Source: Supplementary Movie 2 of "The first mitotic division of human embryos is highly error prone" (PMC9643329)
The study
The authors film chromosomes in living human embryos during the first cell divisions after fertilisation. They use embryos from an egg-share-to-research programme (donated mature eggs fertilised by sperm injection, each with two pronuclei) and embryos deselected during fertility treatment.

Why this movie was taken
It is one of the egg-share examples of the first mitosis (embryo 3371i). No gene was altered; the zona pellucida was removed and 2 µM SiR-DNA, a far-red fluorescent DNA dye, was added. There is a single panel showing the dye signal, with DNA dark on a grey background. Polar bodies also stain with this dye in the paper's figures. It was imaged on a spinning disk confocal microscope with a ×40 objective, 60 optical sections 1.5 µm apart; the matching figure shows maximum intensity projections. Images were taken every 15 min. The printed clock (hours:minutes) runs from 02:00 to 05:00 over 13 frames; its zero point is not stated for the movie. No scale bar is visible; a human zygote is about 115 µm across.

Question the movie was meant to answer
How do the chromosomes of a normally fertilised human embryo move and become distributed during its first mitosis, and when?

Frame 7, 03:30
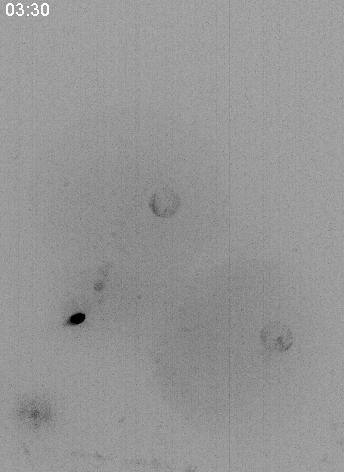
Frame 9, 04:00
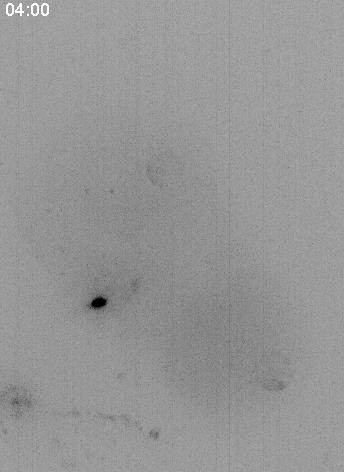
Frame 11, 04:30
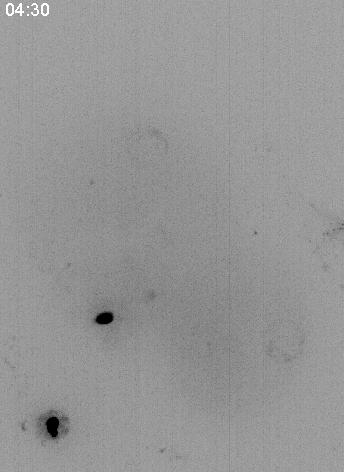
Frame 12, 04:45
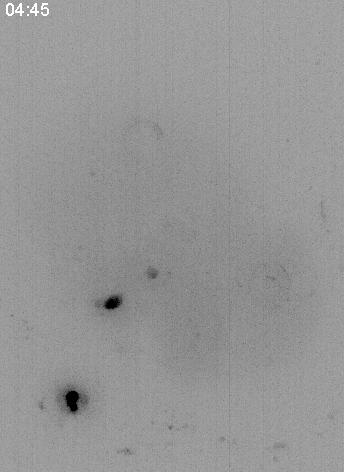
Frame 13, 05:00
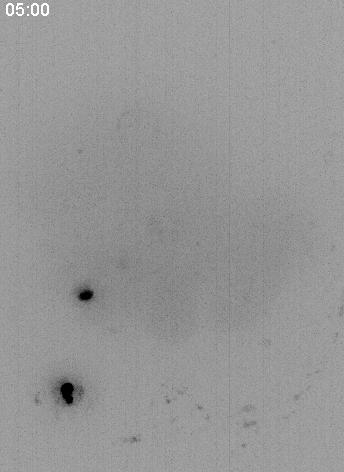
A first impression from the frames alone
The zygote may cleave directly into three parts, with a late third nucleus. A third arm of cytoplasm is present at 03:30 on the side where the third group lay. At 04:45–05:00 a notch separates a third lobe, and a faint patch about 16–17 µm across appears nearby. The third group could have set its own furrow and built a nucleus, linking chromosome misrouting to cell number. The patch is barely above background and was not followed from the group; a fold or large fragment could also give a third outline.

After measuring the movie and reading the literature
Brief three-lobed cleavage; third cell not shown
After this human zygote's chromosomes split into three groups, its outline had three indentations for two frames (15 minutes apart), but neither a lasting third cell nor a third nucleus can be shown in this movie.

What cannot be tested comes first. A third cell needs a closed membrane and a third nucleus needs DNA with a rim in individual sections. This file is one projected DNA-dye channel, so neither can be shown, and no test here addresses cause.

The chromosome part is published: this is the single multipolar case among 12 egg-share embryos, its third group lying at a different depth. The question is whether the cytoplasm followed.

For two of 13 frames it appears to. At 03:15 and 03:30 the outline has three indentations, 16-25 px deep. I checked these against the same embryo before cleavage, where false notches reach 13.3 px at half contrast. Three pass that floor at 6 of 6 contour levels at 03:15 and 5 of 6 at 03:30; the Movie 7 control has at most two while furrowing. One notch sits beside the polar body and falls to 13 px, the floor, when that is masked. By 03:45 most levels keep a single notch, though the two lowest keep three or four, so merging is likely rather than proven.

The late evidence fails. The 05:00 notch is 10-12 px, inside the noise floor, and the gap does not run the length of the lobe. The lobe is not the earlier arm: the arm stays beside the polar body while the lobe shares the lower daughter's outline. Movie 7, shown as a 2-cell embryo, also acquires extra notches late, so settling and overlap can make them.

The patch has the radius of a nucleus at 04:45 and 05:00, z=2.9 and 4.7, but is absent as such at 04:30, and texture elsewhere scores 1.93 against its 1.94. A fading nucleus in Movie 7 shows similar relative contrast, so a dim nucleus remains possible. The third group drops out at 03:15 and nothing joins it to the patch.

The authors list this embryo as multipolar with a PNBD-to-2-cell time of 210 minutes, and follow none of its cells into the second mitosis. They do draw three furrows on a multipolar second division and write "2 (or 3) cell stage" for another zygote. Elsewhere, one of five multipolar first divisions cleaved directly into three or more, and direct three-cell cleavage of normal zygotes is well documented.

Verdict: a real, brief three-notched outline in one embryo; no demonstrated third cell or nucleus. Only the outline is unreported, and it is one more case of a known event.

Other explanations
1. Two cells, with a temporary bulge beside the polar body, then rotation and overlap in projection: about 40-45%. For: late notch within noise; Movie 7 gains extra outline steps though its figure shows 2 cells; Table S1 gives a PNBD-to-2-cell time of 210 min for this embryo. Against: three clear notches at 03:15-03:30.
2. Two cells plus an anucleate fragment: about 20%. For: fragments are common in human embryos (established knowledge). Against: no closed boundary seen.
3. Patch is cytoplasmic texture or overlap: about 70%. For: equal scores in the dense lobe. Against: same 16 px radius in two successive frames.
4. Polar body glow makes the arm: contributes to its tip and to one notch; masking leaves 19.7 and 13.0 px, so not excluded for the second notch.
5. A daughter dividing again by 05:00: <3%, nuclei had only just formed.

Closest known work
Nearest: PMC11199590 (2024, opened): live DNA and tubulin imaging of human 2PN zygotes; 5 multipolar segregations, 1 of 5 with direct cleavage into three or more cells. Same link, with spindles seen; it also speaks for two cells as the usual outcome. 
PMC5575028 (2017, opened): a 2PN zygote dividing directly into three cells, sub-diploid clones; no live chromatin. 
PMC11180787 (2024, opened): 922 2PN zygotes with instant direct cleavage; brightfield only. 
PMC9528162 (bovine; abstract only): multipolar zygotic division with genome segregation. 
Source PMC9643329 (opened) Fig 5a: three furrows after a multipolar second division. 
Left as new: only the unreported three-notched outline of this one embryo at 03:15-03:30.

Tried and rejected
Circle fits for daughter volumes failed (edges jumped onto nuclei, residuals up to 16 px) and are not used. The lowest contour level (0.40) is unusable before cleavage. A possible arc beside the polar body at 04:15 lies in its glow. A blob search found no third-group candidate at 03:15-04:00. An earlier version of this report treated the 05:00 notch as measured; the pre-cleavage floor removed it. Movies 5 and 6 unsuited to cell counts.

